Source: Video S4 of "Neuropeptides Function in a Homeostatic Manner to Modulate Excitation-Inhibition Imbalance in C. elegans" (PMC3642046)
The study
The authors use worms carrying acr-2(gf), a gain-of-function mutation in a nicotinic acetylcholine receptor subunit expressed in cholinergic motor neurons, already known to unbalance excitation and inhibition in the locomotor circuit. They combine it with mutations in neuropeptide genes and in genes for neuropeptide processing and release, and test whether movement changes.

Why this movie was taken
It is one of a set of locomotion videos of adults of different genotypes. This one is the egl-3(lf); acr-2(gf) double mutant (caption misprints "eg-3"; allele not given). EGL-3 is a proprotein convertase that processes neuropeptide precursors. One worm is seen on an agar plate in a single panel, with no fluorescent marker. Methods for the behaviour assay: young adults on NGM plates, filmed 90 s at 5 frames per second, which fits the number of distinct frames. No clock or scale bar. The assay scores "convulsions", defined as visible shortening of body length.

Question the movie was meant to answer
How does an adult of this genotype move, and does its body length visibly change, how often and how strongly?

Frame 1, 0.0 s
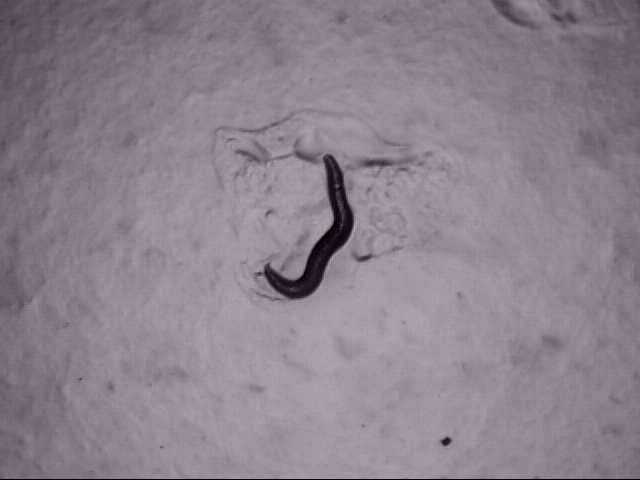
A nematode crawls when body wall muscles on its dorsal and ventral sides contract in alternation. Cholinergic motor neurons excite the muscle on one side and also drive GABA neurons that relax the opposite side, so the body bends without changing length. In acr-2(gf) animals, an overactive acetylcholine receptor in the cholinergic motor neurons raises excitation and, from earlier work, lowers inhibition. Both sides can then contract together, and the worm shortens briefly: a convulsion. This animal also lacks EGL-3, which cuts neuropeptide precursors into active peptides inside dense-core vesicles. If such peptides restrain the overexcited circuit, losing them should make convulsions more frequent or stronger; if they promote excitation, fewer should follow.

At this moment the worm holds opposing bends along its body, with a more tightly curled tail, so dorsal and ventral muscles are contracting unequally, as in a crawling posture. The blunt end with the paler pharynx is the head, and the tapering end is the tail. The disturbed bacterial lawn lies mostly close around the body, which suggests it has stayed nearby, though one frame cannot prove it. The thick midbody may reflect retained eggs, common in egl-3 mutants, or partial contraction; body length needs later frames for comparison.

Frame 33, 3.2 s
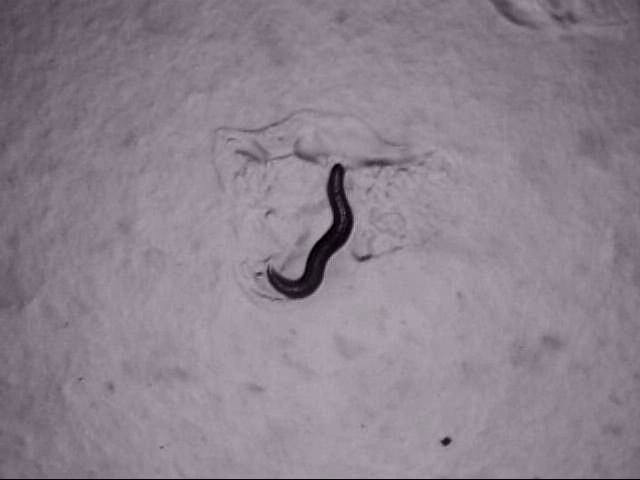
The worm goes through a brief convulsion: muscles on both sides contract together and the whole body shortens. After about a second at rest, its length measured along the body curve falls by roughly 6%, most of it between 1.2 and 2.4 s. The head draws in and the tail tip slides inward at the same time, while the midbody stays put, so the two ends approach each other. Backing would move both ends the same way, and bending alone would leave the curved length unchanged. The front of the body also thickens by a few percent, as expected when a body of nearly fixed volume gets shorter.

The head flexes to one side as the contraction starts, then swings to the other side and leaves the neck bent the opposite way. Left-right switching therefore still works at the front and is superimposed on the joint contraction. The midbody bend and tail curl persist, so no wave travels along the body to drive crawling. Overexcitation from acr-2(gf) is the likely cause, though three seconds cannot give a frequency.

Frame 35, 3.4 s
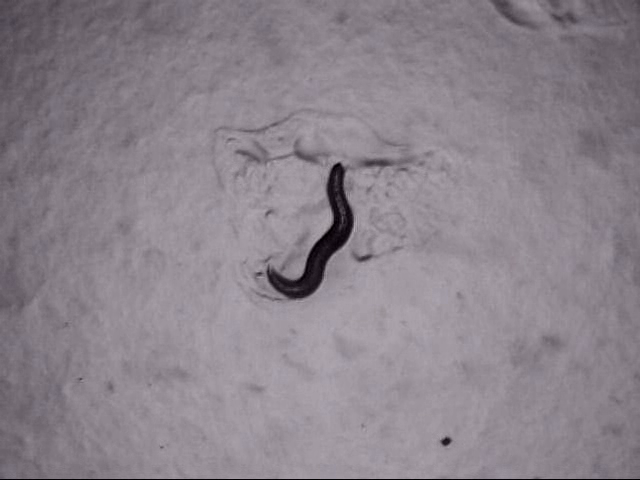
The worm stays shortened at the end of its convulsion while the nose begins a small flexion. Over this 0.2 s its body length holds about 6% below the resting value at the start, so dorsal and ventral muscles are probably still under joint tension. The pause is a contracted posture, not a return to rest.

The tip goes from blunt and rounded to a narrower point tilted slightly to one side, while the neck bend behind it keeps its shape. This is probably a foraging movement, in which a few head muscles flex the nose independently of the neck, or a slight roll of the tip. In other work, head motor neurons such as the RMDs drive such movements, whereas acr-2 acts mainly in the A- and B-type cholinergic motor neurons of the ventral cord (PMC2787625).

The midbody bend and tail curl stay in place and the head has not clearly re-extended, so neither recovery nor a propagating wave can be seen in this step.

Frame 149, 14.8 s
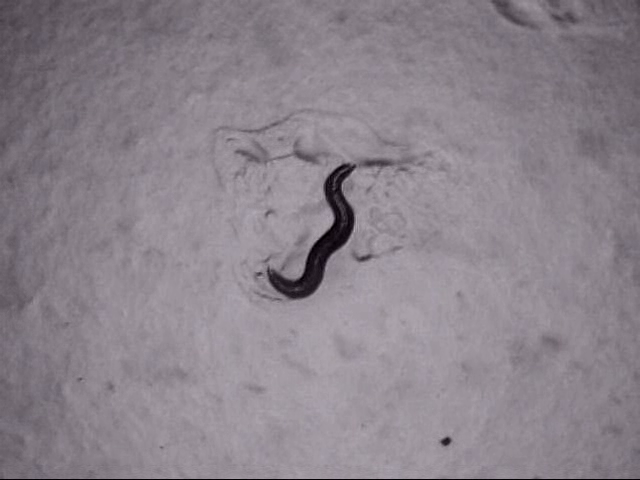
The worm relaxes from its first convulsion and then has a second, stronger one. Between 3.4 and about 9 s the head advances, the tail tip eases outward and the body lengthens by about 8%, around a midbody that holds its place. Such elongation at both ends suggests that opposing muscles let go together and that internal pressure and the elastic cuticle stretch the body back.

From about 11 s the body shortens abruptly, losing some 8–10% of its length within about 1.2 s. The tail tip slides inward along its own axis as the head draws back. The front also becomes about 14% shorter along its own curve, so bending cannot account for the retraction and dorsal and ventral muscles must be contracting together.

One-sided excitation is added to this: the head hooks to one side, and by 14.8 s the hook has opened into a deeper neck bend while the body is regaining length. The onset comes about ten seconds after the previous one. Residual acr-2(gf) overexcitation is the likely drive, and no bend travels into the trunk.

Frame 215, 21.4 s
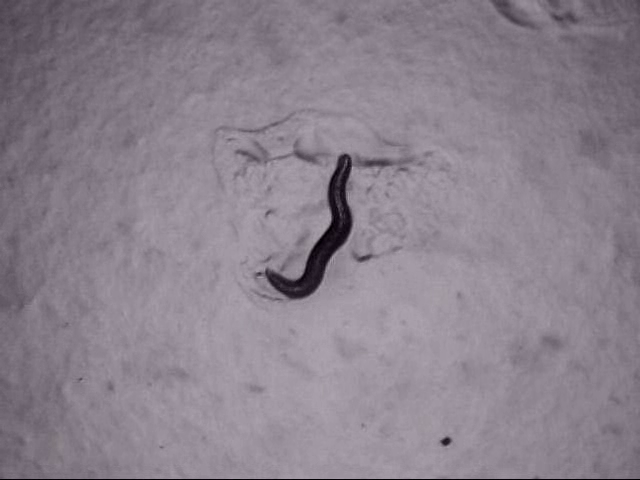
The worm finishes relaxing from the second convulsion and, at the very end of this interval, starts a third. From 14.8 to about 19 s its length recovers by some 5% and the head tip advances by about 6%, fastest in the first second or so, as the neck bend becomes shallower where it stands. Opposing muscles are probably relaxing together while the extra excitation on the bent side fades. By 21.4 s the head has swung across to point almost straight ahead.

Just after 21 s the direction reverses. In the last 0.4 s the body loses about 3% of its length, with the head and the tail region both drawing in although the neck is not bending more deeply. This simultaneous shortening at both ends marks the onset of joint contraction, about ten seconds after the onset of the last one. Its final size cannot be known yet.

The midbody bend does not travel, so the trunk still generates no crawling wave.

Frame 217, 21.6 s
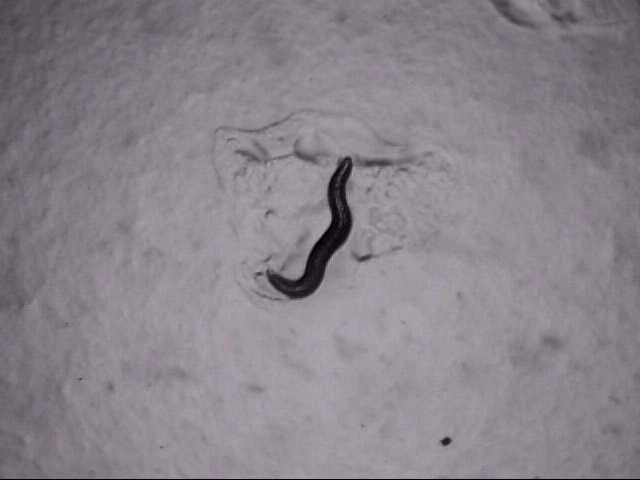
The worm is in the fast phase of a convulsion, with both ends drawing toward the midbody. In 0.2 s it loses another 1–1.5% of its length, and the front and rear shorten together along the body curve. Since 21 s the loss has reached about 4–5%. Dorsal and ventral body wall muscles are therefore probably contracting at once, as expected when acr-2(gf) raises cholinergic drive and weakens inhibition.

The nose and front of the head also tilt toward the inner side of the shallow neck bend. Head muscles on that side probably contract more strongly than their opponents, so a one-sided component rides on the joint contraction, although a slight roll of the head could also change the tip's outline. The tilt accounts for some of the head's retraction but cannot explain the shortening of the rear.

The midbody bend stays in place and no travelling wave appears.

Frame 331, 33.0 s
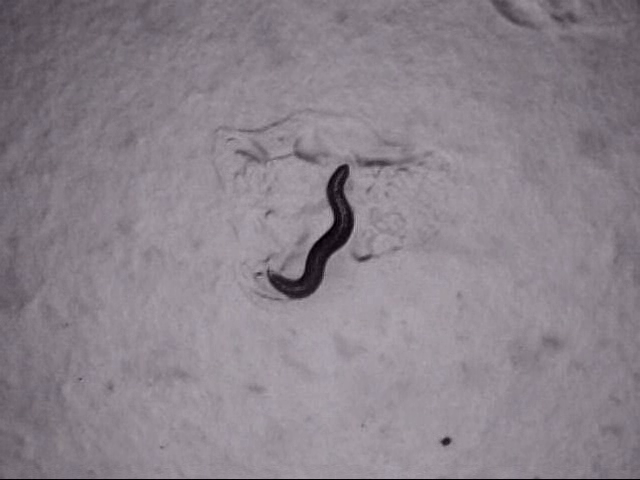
The worm completes its third convulsion, relaxes, and has a fourth. By about 22.6 s its body is some 10% shorter than before the contraction began, with the head drawn back and the tail tip pulled inward around a fixed midbody. It then re-extends slowly: half of the shrinkage of its outline is recovered in about 2.5 s and full length returns by about 29 s, as the neck straightens and slims.

From about 30.5 s the body shortens abruptly again, by 8–10%, with most of the loss complete within about 1.2 s. The head looks blunter and broader, and the tail tip moves inward at the same time. The neck bend deepens too, but length measured along the curve falls, so joint contraction of dorsal and ventral muscles is the main event and one-sided bending an addition. By 33.0 s re-extension has only just begun.

Fast shortening followed by slow recovery suggests active contraction and then passive relaxation against internal pressure and the elastic cuticle. The two onsets lie 9–10 s apart, which points to a recurring drive, probably acr-2(gf) overexcitation. The midbody bend does not travel.

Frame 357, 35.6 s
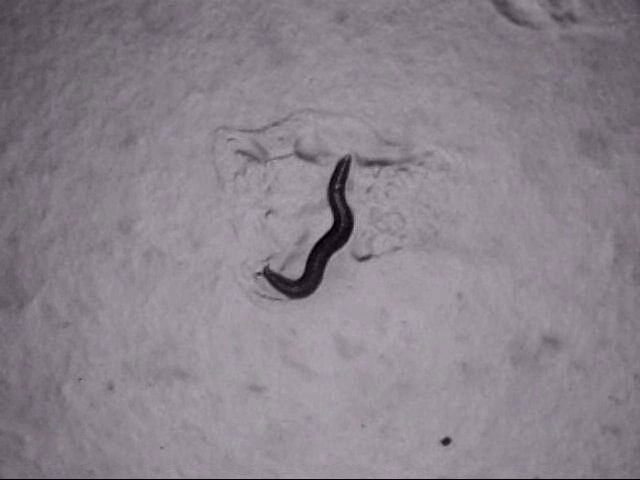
The worm relaxes at both ends at once and regains most of the length lost in the convulsion. From 33.0 to 35.6 s the head tip advances by about 4–5% of body length, most of it in the first 1.5 s. The tail tip eases outward by roughly 2–3%, mainly from about 33.9 s on. The midbody bend stays where it is, so this is elongation rather than crawling.

The neck keeps its bend while the head in front of it lengthens and narrows, which simple straightening would not explain. Dorsal and ventral muscles there are probably relaxing together, letting internal pressure and the elastic cuticle restore length. Opening of the tail curl and a levelling of a tilted head could add slightly to the gain.

At 35.6 s the body is still about 2% short of its fully extended length. The recovery is spread over several seconds, whereas the shortening before it took little more than one, as expected if muscles are driven actively into contraction and then released. No bend travels along the trunk.

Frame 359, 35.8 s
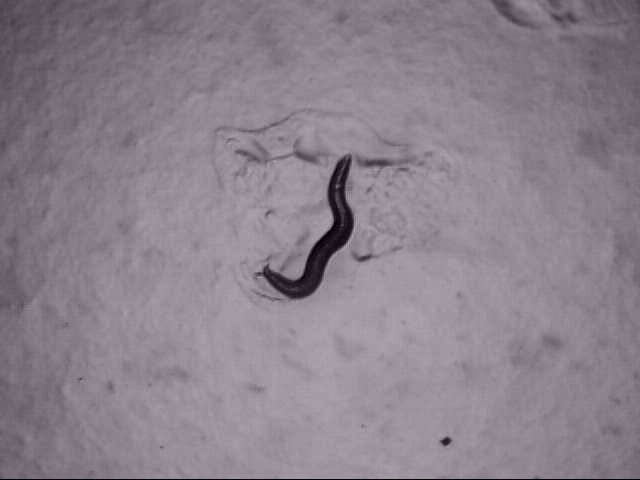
The worm holds its newly lengthened posture, with no visible change over this 0.2 s. The head tip, neck bend, midbody bend and tail curl all keep their places, so opposing muscles show neither renewed shortening nor further relaxation. The pharynx and gut outline look crisper only because the whole image sharpened, so this is not evidence of pharyngeal pumping or muscle contraction.

The pause fits the earlier slowing of head extension, and suggests that muscle tone and the body's elastic, pressurised resistance are near balance for now. It also shows that the lengthening is not followed at once by an abrupt contraction, though one frame step says little about how often convulsions occur.

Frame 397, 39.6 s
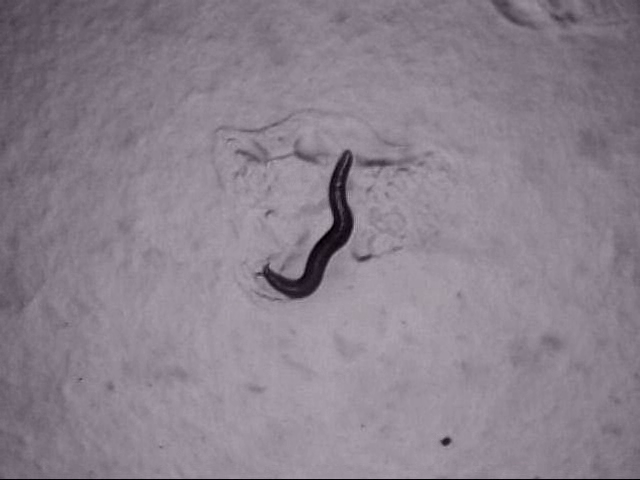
The worm extends its head slightly further, then holds it there, so the pause at 35.8 s was brief and not the end of relaxation. From 35.8 to about 37.7 s the head tip advances by roughly 2% of body length, then stays almost level. The nose changes from a point tilted toward the inner side of the neck bend to a rounder, straighter tip, probably as head muscles on that side relax.

The neck bend becomes only a little shallower, and a pale landmark probably near the back of the pharynx moves forward much less than the tip. Most of the gain therefore lies in the head itself, through nose straightening and perhaps slight relaxation of opposing muscles, although head tilt could add to it.

The tail tip and midbody bend hold their places, unlike at 33.9–35.6 s when both ends lengthened. The trunk shows no visible convulsion and makes no crawling wave.

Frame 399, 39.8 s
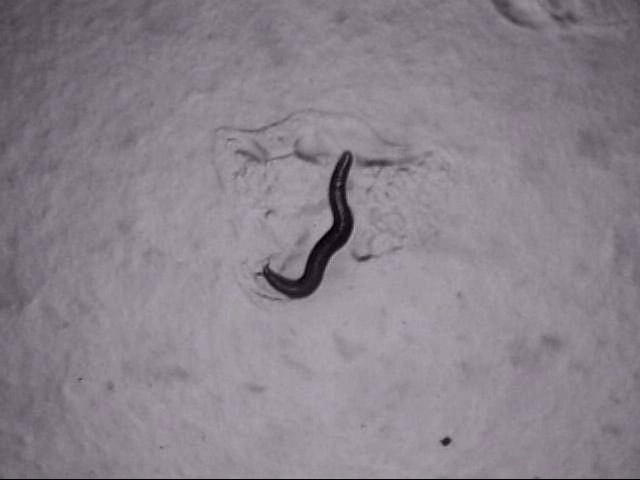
The worm keeps its extended posture, with no clear movement over this 0.2 s. The neck bend, midbody bend and tail curl all hold their places. The head tip sits back by no more than about 1% of body length, too little to separate from frame-to-frame variation in its outline. Opposing body wall muscles therefore show no detectable joint contraction, and the nose stays rounded and nearly straight, so head muscles have not begun another clear flexion.

The pale landmark near the back of the pharynx looks more banded, but image texture also changes across the empty agar, so this cannot be read as pharyngeal pumping or local muscle contraction.

The plateau reached after about 37.7 s thus continues, with muscle tone probably steady against the body's internal pressure and elastic cuticle. Whether the slow retraction seen after earlier extensions will follow cannot be told from this step.

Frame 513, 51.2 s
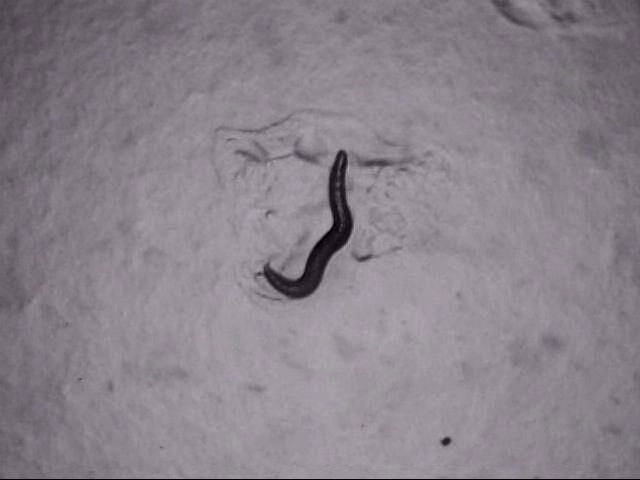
The worm has another convulsion, smaller than those before it, and then recovers. The nose first swings away from the inner side of the neck bend, most strongly around 42.4 s. As it does so, the body begins to shorten, and between about 42.0 and 43.2 s it loses roughly 5% of its length. The head tip draws back by 3–4% of body length and the tail tip moves inward by 1–2%, while the midbody bend stays in place. The neck bend does not deepen, and the loss is measured along the body curve, so dorsal and ventral muscles are contracting together.

The onset is as rapid as in the larger convulsions, with most of the loss in about 1.2 s, so it differs in strength rather than in kind. Perhaps fewer muscles are recruited when one-sided head excitation runs at the same time. The nose has swung back by about 43.6 s.

Both ends then re-extend by about 47.4 s and hold through 51.2 s, probably as the muscles relax against internal pressure and the elastic cuticle. Residual acr-2(gf) overexcitation is the likely drive. No crawling wave follows.

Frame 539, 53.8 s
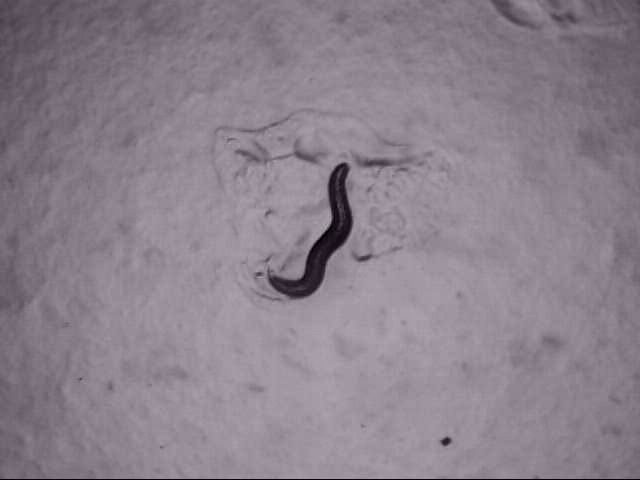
The worm has a strong, fast convulsion, shortening from both ends at once. It holds its length until about 52.4 s and then loses roughly 10% of it, most of this within about 1.2 s and slowing by 53.8 s. The head draws back by about 6% of body length and the tail region by about 4%. The midbody bend stays put, so the ends approach a fixed trunk, which backing would not explain.

The head also tilts toward the inner side of the deepening neck bend and looks broader, so one-sided contraction adds a little to its retraction. The tail tip, however, slides back roughly along its own axis, and the body shortens along its own curve, so dorsal and ventral muscles are contracting together along much of the body.

The fall is about twice that near 43 s at a similar duration, which suggests that more muscle is recruited rather than that the contraction lasts longer. Overexcitation from acr-2(gf) is the probable drive. Re-extension has not yet been seen.

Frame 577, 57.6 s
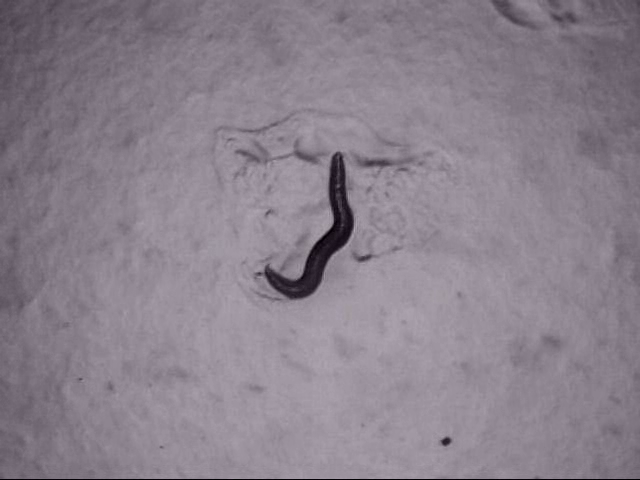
The worm relaxes and regains most of the length it had just lost, which completes the contraction and recovery cycle of the convulsion. The nose starts to swing out of its tilt by 54.4 s with almost no forward gain. The head tip then advances by about 6% of body length, fastest from about 55 to 56.3 s. The tail region eases outward by 3–4%, mostly by about 56 s. Both ends thus move away from a midbody that stays in place, which crawling would not produce. At 57.6 s the body is within about 2% of its fully extended length.

The head and neck also straighten and narrow, so release of one-sided contraction supplies part of the head's advance. Lengthening at the tail as well suggests that dorsal and ventral muscles relax together, letting internal pressure and the elastic cuticle stretch the body back.

Recovery takes more than three seconds, slower than the roughly one-second shortening. This supports brief excitation, probably from acr-2(gf) activity, followed by passive relaxation. No bend travels along the trunk afterward.

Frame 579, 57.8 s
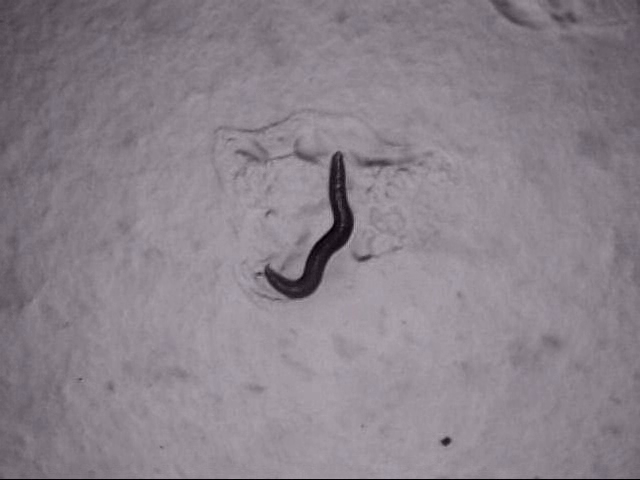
The worm holds the length it has regained after the convulsion, with no clear movement over this 0.2 s. The neck, midbody bend and tail curl all keep their places. The nose looks very slightly narrower and further forward, but by no more than about 1% of body length, too little to separate from frame-to-frame variation in its outline; the overall tint of the image also shifts, on empty agar as well as on the worm.

Recovery has therefore slowed, with the body still a little short of its fullest length, and dorsal and ventral muscles are probably nearly back to a steady tone balanced against internal pressure and the elastic cuticle. The co-contraction is not followed at once by another one, as might be seen if convulsions came in a rapid series, though a single frame step says little about their frequency. Relaxation has not led into a crawling wave either.

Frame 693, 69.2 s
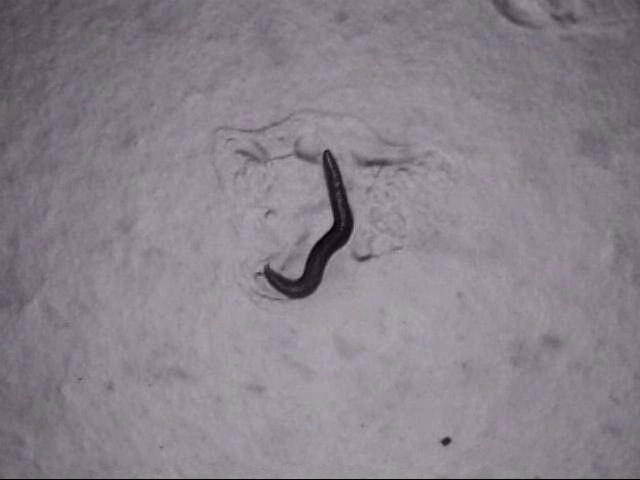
The worm has a further convulsion and then recovers. It gains the last 2% of its length by about 60 s, holds it to 61.6 s, and then shortens by 8–9%, most of it between 61.8 and 63.2 s. The head tip draws back by about 7% of body length and the tail tip moves inward by about 2%, while the midbody stays put. The head also looks broader, so dorsal and ventral muscles are contracting together.

The body re-extends mostly by 67.3 s, slower than it shortened. As it lengthens, the straight neck swings toward the inner side of the bend behind it, so one-sided excitation is added as co-contraction fades.

This is the seventh convulsion, after those starting near 1, 11, 21, 30.5, 42 and 52.5 s, so they recur roughly every ten seconds. Defecation contractions, about 45–50 s apart in wild type, are too infrequent to explain the series. Repetitive acr-2(gf) overexcitation fits, but EGL-3's effect on it requires comparison with acr-2(gf) alone.

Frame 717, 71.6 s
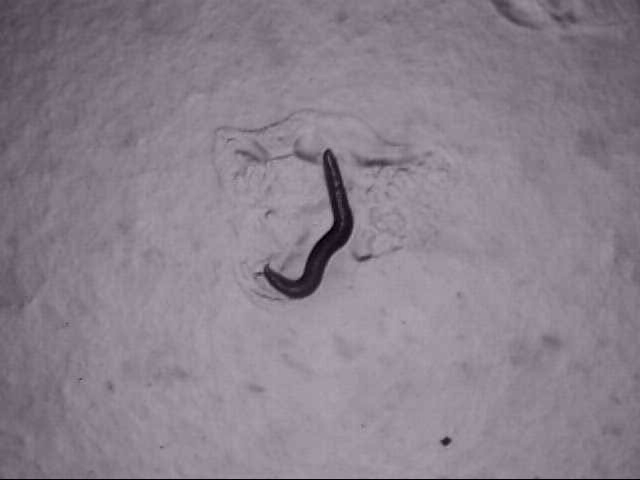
The worm rests at its recovered length, with no convulsion over these 2.4 s. The head tip and tail tip stay within about 1% of body length of where they were, and the neck, midbody bend and tail curl keep their shape. The nose outline looks marginally rounder, but this is no larger than frame-to-frame variation. Dorsal and ventral muscles are therefore probably at steady tone, balanced against internal pressure and the elastic cuticle.

The stillness covers the whole interval, so the motor circuit seems quiet between bouts of co-contraction and is not continuously overexcited. It also fits the roughly ten-second rhythm: after the shortening near 63 s, the next would be expected around 73 s, which gives that pattern a direct test. The relaxed worm still starts no crawling wave, so poor locomotion here is not simply crawling interrupted by convulsions. Loss of EGL-3 may contribute, but an acr-2(gf) animal filmed in the same way also stayed on one spot for 90 s, so the immobility cannot be credited to EGL-3 from this worm.

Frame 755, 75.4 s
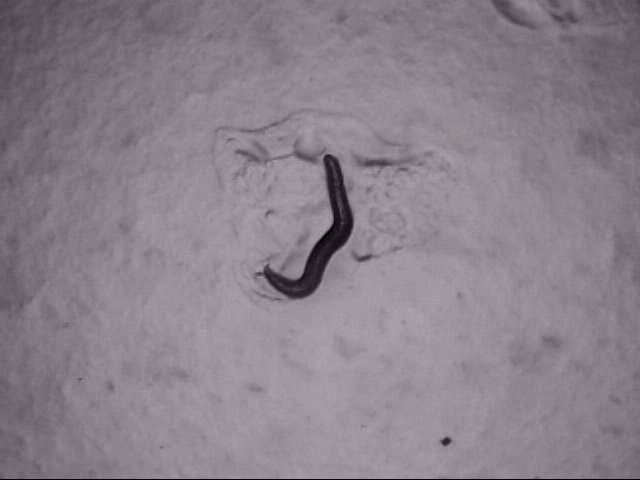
The worm begins to draw in its head close to when the ten-second rhythm predicted, so the motor circuit has probably entered another bout of excitation. The body stays still until about 73 s. From about 73.5 s the head tip retreats steadily, by 2.5–3% of body length by 75.4 s, and the nose changes from narrow and pointed to blunt and broad, tilting slightly toward the inner side of the bend behind it.

The neck keeps its course instead of bending more deeply, so opposing muscles at the front are probably contracting together, with nose flexion or head tilt adding to the change. The tail tip and midbody hold their places, unlike at 53 and 63 s when both ends moved inward. So far this is a slow anterior shortening, not a whole-body convulsion, and it may still be building.

The timing supports a recurring drive, plausibly acr-2(gf) overexcitation, whose strength and reach vary between bouts. No crawling wave accompanies it.

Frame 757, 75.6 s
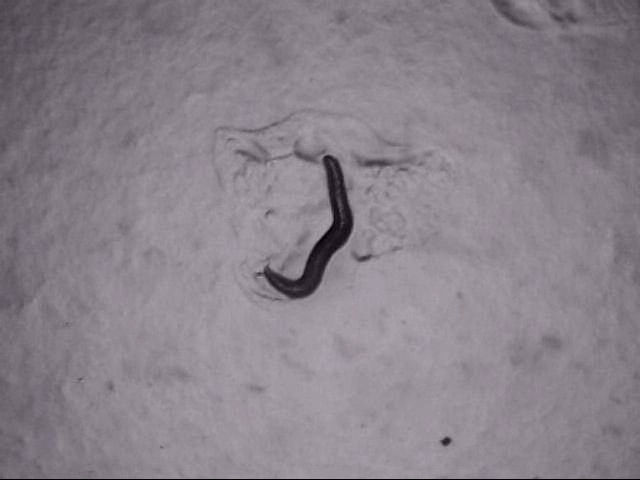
The worm's head flexes very slightly further toward the inner side of the bend behind it, continuing the nose tilt noted just before. Over 0.2 s the tip becomes a little more slanted and slips back by no more than about 0.5–1% of body length, close to the variation between frames. Muscles on the inner side of the head are probably contracting a little more strongly than their opponents. If real, the tiny retraction could come from this tilt alone and does not by itself show further co-contraction.

The neck, midbody bend and tail curl keep their places, and the tail tip does not move inward. The bout that began near 73.5 s therefore remains confined to the front end, with no sudden step into whole-body shortening. Re-extension has not begun either, so whether the circuit is still building excitation or has reached its peak remains open.

